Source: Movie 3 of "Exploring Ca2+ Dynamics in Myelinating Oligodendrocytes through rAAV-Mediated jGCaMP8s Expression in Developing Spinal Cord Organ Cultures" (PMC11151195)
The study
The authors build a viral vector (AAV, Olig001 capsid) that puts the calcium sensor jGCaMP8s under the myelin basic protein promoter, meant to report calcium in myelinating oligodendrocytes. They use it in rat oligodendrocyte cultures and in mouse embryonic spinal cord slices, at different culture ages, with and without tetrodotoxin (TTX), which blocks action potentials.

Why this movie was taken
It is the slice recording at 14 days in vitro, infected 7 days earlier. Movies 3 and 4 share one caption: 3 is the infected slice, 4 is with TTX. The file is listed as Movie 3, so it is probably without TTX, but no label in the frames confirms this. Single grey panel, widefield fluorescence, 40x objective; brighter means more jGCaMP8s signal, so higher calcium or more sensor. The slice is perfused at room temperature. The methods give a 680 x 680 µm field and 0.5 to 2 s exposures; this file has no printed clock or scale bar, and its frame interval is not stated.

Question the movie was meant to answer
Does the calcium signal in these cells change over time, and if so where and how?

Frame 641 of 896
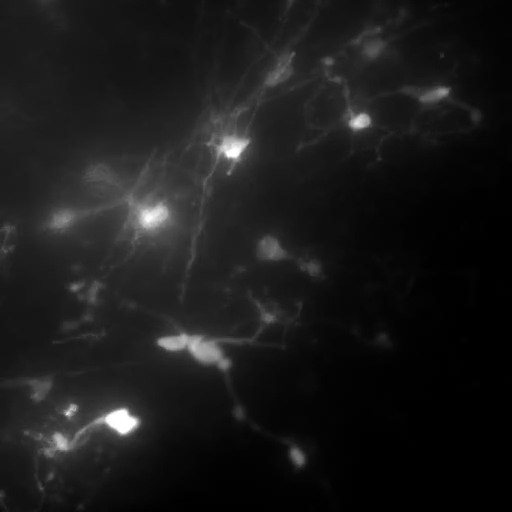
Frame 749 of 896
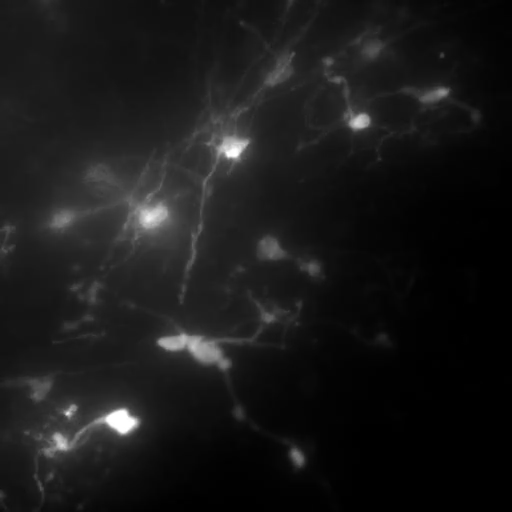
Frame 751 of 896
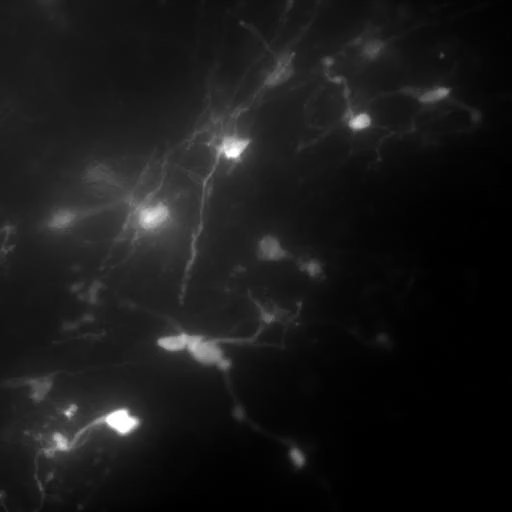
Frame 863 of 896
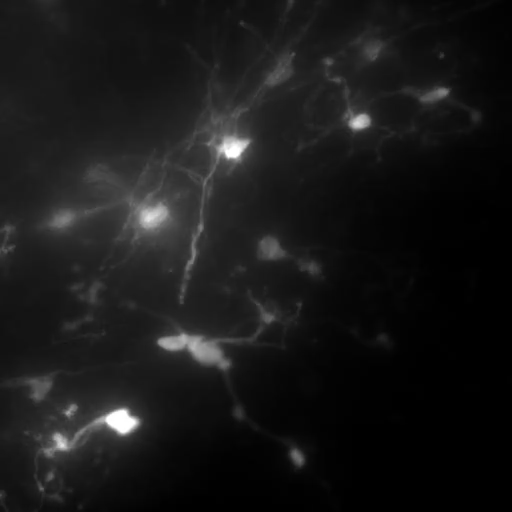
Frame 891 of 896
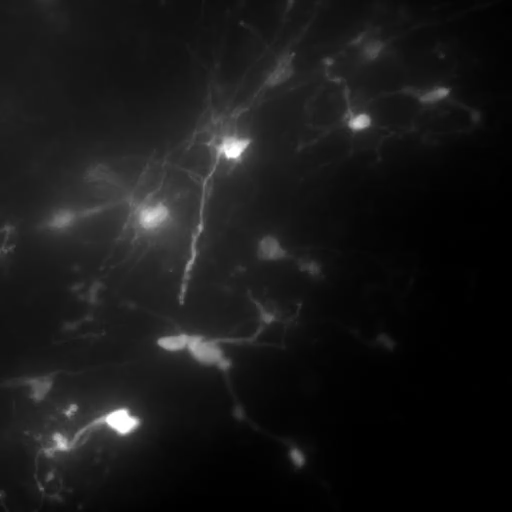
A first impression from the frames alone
Second response of the long process starts in its outer part and reaches the soma end last. Frames: the tip rises at about 689-697, the outer half strongly at 705-719, and the soma end only at 741-749. The soma gains about 7% from 751 to 863, and the process is brightest from about 871 to the end. The first response (about 55-225) stayed in a mid-process stretch. Knowledge: local process transients without somatic ones are described in cultured oligodendrocytes. Inference: calcium signalling may be recruited from the outer part toward the soma over tens of frames, far slower than a typical calcium wave. This could reflect slow store-release recruitment or separate inputs switching on in turn. The soma is partly saturated, so its timing is weak.

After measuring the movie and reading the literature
Patchy calcium rise along one oligodendrocyte process
In one long branch of a myelin-making cell, calcium signal rises in separate outer patches and reaches the part nearest the cell body last, but a rise that travels from the tip was seen in none of the four events, and the late rise near the cell body may be a separate event.

No test of mechanism is possible here, and the timing comes from a compressed file. Within those limits, the long process below the bright soma does light up again late in the movie, at the frames the first reader gave. Half-rise is at 693-695 in the last 30 pixels of the tip, 709-717 in the outer and middle part, and 739-747 at the soma end. Drift is negligible then and other structures keep their sharpness; the outer process brightens at constant width, although one middle stretch narrows.

About two thirds of image blocks do not change between kept frames, and the picture is refreshed at frame 751, where the soma end steps up. In a re-encoded simulated simultaneous rise, half-rise times differed by up to 16 frames at similar compression and up to 36 at stronger compression, against 54 here. Tip before middle is therefore probably real; short delays toward the soma are less secure.

A wave from the tip is not supported. The tip comes first in 1 of 4 events. Even there, tip and middle are separate patches, the stretch between them is later than the middle, and the middle flickers at 655-677, before the tip. Two of four events stay in the middle.

A later soma-side end is better supported than I first allowed. It is last in 2 of 2 events that reach it. In the largest rise, 20% onsets run from 851-855 in the outer half to 877 at the soma end, with the rise shrinking inward to near noise. In the second response, by contrast, the soma end rises at 747-753 together with a sibling branch and the soma, while the outer part is flat or falling, and the soma-side stretch had risen alone at 310-470. I read that as a separate perisomatic event, but continuous inward spread remains possible.

Movie 4, the same field in TTX, has no comparable event in this process. Of three Movie 7 processes, one starts at its tip, one in its middle, and one just inside its tip with half-rise moving inward.

The paper prints the outer part of this event (Figure 3H, h') but reports only frequency, duration and amplitude. The nearest paper I opened describes local process transients without soma transients in culture (PMC7438061). Onset order along a process in a slice is what remains, for one process; key in vivo papers could not be opened.

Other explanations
1. Continuous slow spread from the outer or middle process to the soma end, about 22%. For: the ordered onsets just listed, soma end last in 2 of 2 events. Against: soma end co-onsets with a sibling branch and soma; its rise does not shrink; soma-side stretch rose alone at 310-470. Codec timing error for weak slow rises (up to 36 frames) covers part of these delays.
2. Wave that travels from the free tip, about 5%. For: tip first in 1 of 4 events; Movie 7 process A starts at its tip (243) before inner bins (257-265), but these inner rises are small and noisy, and the bin at its soma had half-risen at 215. Against: gap between tip and mid patches, mid precursors, other events.
3. Video compression makes the order, about 8%; low for tip versus mid, higher for the soma end. 67% of blocks do not change between kept frames; frozen runs have median 4, maximum 20 frames. Re-encoding a simultaneous rise gave half-rise spreads of 0-16 frames at 0.65-0.84 unchanged blocks, 12-14 at 0.84-0.86 with more noise, and up to 36 at 0.91-0.92. Observed: 54 frames. Encoder settings were guessed.
4. Focus or drift, about 5%. Shift at most about 0.1 px from frame 651 on. Sharpness of 8 regions within 8% from 681 to 891; outer process width (y250-295) steady while its peak rises 2-4 fold. Against: width at y215-230 did fall (about 12-15 to 5-9 px, 697 to 725), which may be a second structure beside a dim process or a local focus change. No z-stack.

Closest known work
Nearest opened: PMC7438061, Rui et al. 2020 (passages): spontaneous local calcium transients at discrete sites of oligodendrocyte processes, without somatic transients, from store-operated entry and store release. Same: independent local sites. Differs: cultured rat cells without neurons, events of a few seconds. Left as new: onset order along one process in a slice, over minutes.
PMC11151195 (opened): shows this event in Fig. 3H h'; no onset order.
PMC10767123, 2024 (opened, passages): process calcium events in cultured oligodendrocytes, soma events relatively rare; no onset order in the passages read.
PMC6771819 (search result only): glutamate-evoked calcium influx in pre-myelinating oligodendrocytes.
PMC6478117 (Krasnow 2018) and PMC5742537 (Baraban 2018): not in the open collection. Battefeld 2019, microdomain transients and waves in internodes: cited by the source, not found by search, known by title only. Newness is therefore not established.

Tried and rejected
Codec as full cause of tip versus mid: rejected by re-encoding (a first attempt crashed). Whole-field drift or focus change: not seen, local tilt not excluded. First kymograph path lay left of the ridge and was redrawn. Travelling start at the tip: not seen in the other three events. Same process under TTX: only a raised stretch decaying at the start and small soma-side rises at about 190-280; one field, one order, bleaching. Correction on rechecking: I had called Movie 7 process C unordered, but its half-rises run inward (219, 229, 243, 248), with tip 244 and innermost 237; its 20% onsets (209, 223, 229, 203, 203) are not ordered and its rises are only 5-11 grey levels (1.6 innermost), next to the refresh at 251.

